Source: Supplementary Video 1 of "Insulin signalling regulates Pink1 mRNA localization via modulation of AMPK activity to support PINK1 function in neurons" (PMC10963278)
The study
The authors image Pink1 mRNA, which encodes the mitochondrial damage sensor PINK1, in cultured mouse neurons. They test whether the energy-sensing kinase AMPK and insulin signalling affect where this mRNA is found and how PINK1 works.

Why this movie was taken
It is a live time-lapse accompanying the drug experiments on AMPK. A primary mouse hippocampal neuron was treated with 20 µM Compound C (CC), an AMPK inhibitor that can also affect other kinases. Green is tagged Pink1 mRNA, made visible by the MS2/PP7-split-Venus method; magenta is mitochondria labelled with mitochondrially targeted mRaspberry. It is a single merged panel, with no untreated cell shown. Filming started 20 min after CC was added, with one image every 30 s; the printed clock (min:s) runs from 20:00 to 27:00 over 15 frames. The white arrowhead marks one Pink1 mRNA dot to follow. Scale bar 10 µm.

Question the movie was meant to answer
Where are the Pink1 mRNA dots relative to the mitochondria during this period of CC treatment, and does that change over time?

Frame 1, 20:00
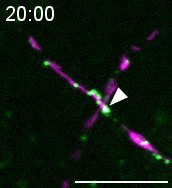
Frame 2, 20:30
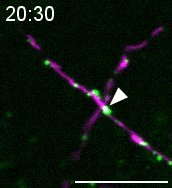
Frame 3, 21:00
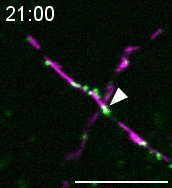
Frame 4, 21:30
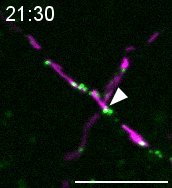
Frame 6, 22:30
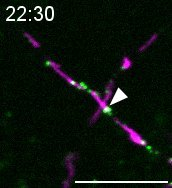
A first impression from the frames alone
A Pink1 mRNA cluster occupies a site before matrix is lost there, and dots spread around the gap and back as it opens and refills. Frames: at 20:00–20:30 the brightest cluster sits near the stretch that thins at 21:00 and becomes a gap from 21:30 to 23:00. As it thins, dots appear about 1 µm farther along, at and beyond the gap. The gap refills by 23:30, and from 25:00 dots again occupy positions nearer the crossing. Established: constrictions often form at ER contacts, and inner-compartment constriction can be reversible. Inference: the site may be a pre-existing contact that holds mRNA and also pinches the tubule, or local PINK1 production may accompany constriction. The order, mRNA first and thinning second, is the unusual part, but it is one event and dot identities are uncertain.

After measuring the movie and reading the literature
Pink1 mRNA dots near a mitochondrial gap
In one drug-treated neuron a narrow gap opens for about two minutes between a dim and a bright stretch of mitochondrion and then closes while nearby Pink1 mRNA dots shift across it, but the weak point was already there in the first frame and weak points along the neurite are no closer to mRNA dots than chance.

The proposed link between Pink1 mRNA and the gap did not pass its test. Over 88 matrix dips along the neurite, dots were no nearer than shifted controls (0.79 vs 0.83 µm, p=0.48), while dots planted on the dips were detected. Tests with ER, Drp1, outer-membrane or endosome markers, an untreated neuron or a control mRNA cannot be run.

What is seen is one event in one neurite. In the mitochondria-only recording of this cell, matrix signal at about 5.4 µm drops in frame 3, nearly vanishes in frames 4-7 and returns in frame 8. Drift is negligible then and neighbouring structures stay sharp. Meanwhile mRNA dots redistribute: the green share on the crossing side falls from 0.66 in frame 1 to 0.17 in frame 5, and partly recovers by frames 11-14.

The claimed order, mRNA first and thinning second, is not supported. Frame 1 already shows a thin, dim stretch meeting a segment 1.7 times brighter, where the gap later opens. The early cluster lies on the tip of the bright segment, 0.2-0.5 µm from the later gap, a closeness 23-54% of random positions reach. Measured to the dip present in those two frames it is 0.6-0.9 µm away, and dots come within about 0.3 µm only as the gap opens.

My reading is two segments that part briefly and reconnect. After refill the brightness step fades, the middle part gains matrix signal, the right part loses a similar amount and the total barely changes. Sharing of contents is inferred; sliding, or a reversible inner-compartment constriction as described in neurons, remains possible.

At this one site dots are closer to the dip than expected (p=0.03; p=0.055 by shifting). The frames are dependent and the site was chosen after viewing. Two other gaps in the same neurite usually have their nearest dot about 1 µm away.

The other two movies are channels of the same cell, so independent repeats number zero. The paper shows the field in Fig. 1d for dissociation of an arrowed dot and does not discuss the gap. The other mRNA figures I opened plot overlap, dot counts or motility, not position relative to gaps. A review I opened reports FMRP granules with MFF mRNA at neuronal fission sites; the primary paper was unavailable. What is left as new is one example of Pink1 dots near a reversible gap, without evidence that the mRNA marks or causes it.

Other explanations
1. Reversible inner-compartment constriction in one continuous mitochondrion (CoMIC, PMC5472732), mRNA incidental: about 22%. For: spontaneous, repetitive and reversible in neurons. Against: unequal brightness across the site from frame 1 and later redistribution favour two compartments, though a tight constriction could also isolate them.
2. RNA granule, late endosome or ER contact specifically marking this junction: about 6%. For: at this one site dots are closer than shifted controls, 0.24 vs 0.85 µm, p=0.055 (16 dips), or 0.19 vs 0.28 µm, p=0.03, including frames 12-14 after the notch has moved to about 6.0 µm; CC raises late-endosomal Pink1 mRNA (Extended Data Fig. 1p,q). Against: site chosen after the fact, frames dependent, dots 0.5-0.9 µm apart, whole-neurite tests negative.
3. mRNA or local PINK1 production causes the constriction: about 1%. No translation marker; order not supported.
4. Focus, drift or colour-merge artefact: under 1%; excluded by Video 3 and drift measurement.

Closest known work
PMC5472732 (opened), nearest for the event: spontaneous, reversible inner-compartment constriction in neurons, linked to ER and calcium. Same: transient matrix loss in a neurite. Different: no mRNA imaging; here two segments of unequal brightness. What is left as new: only that Pink1 mRNA dots were nearby in one example, under CC.
PMC12858718 (review, opened): reports PINK1 translation at mitochondria-endolysosome contacts, and FMRP granules with MFF mRNA at neuronal fission sites. The primary FMRP paper (PMC11628401) is not in the open collection, so I know it only through this review. Same idea (RNA at division sites); different RNA, and many events.
PMC6333918 (opened): RNA-bearing late endosomes pause on axonal mitochondria, with no fission seen on docking.
PMC10963278 (source, opened).
PMC11428642, PMC9725753: search abstracts only.

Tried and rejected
Focus, drift and merge masking (rejected). Enrichment of dots at mitochondrial ends: whole-field fraction within 0.5 µm similar to background; edge test p=0.80, which missed this gap's edges in frames 1-3, so I repeated it with all matrix dips, which includes them: still negative, p=0.48, with a working planted control. Green-magenta correlation near the gap swings from +0.86 to -0.81, no steady exclusion. Local closeness p=0.03 is uncorrected for frame dependence and choice of site; the shift test at the same site gives p=0.055. Side result: the arrowed cluster stays at 11.2-11.6 µm while the mitochondrial tip withdraws from about 11.6 to 10.4-10.9 µm (frames 7-15), so in this example separation comes largely from the mitochondrion retracting; that is outside the finding tested.

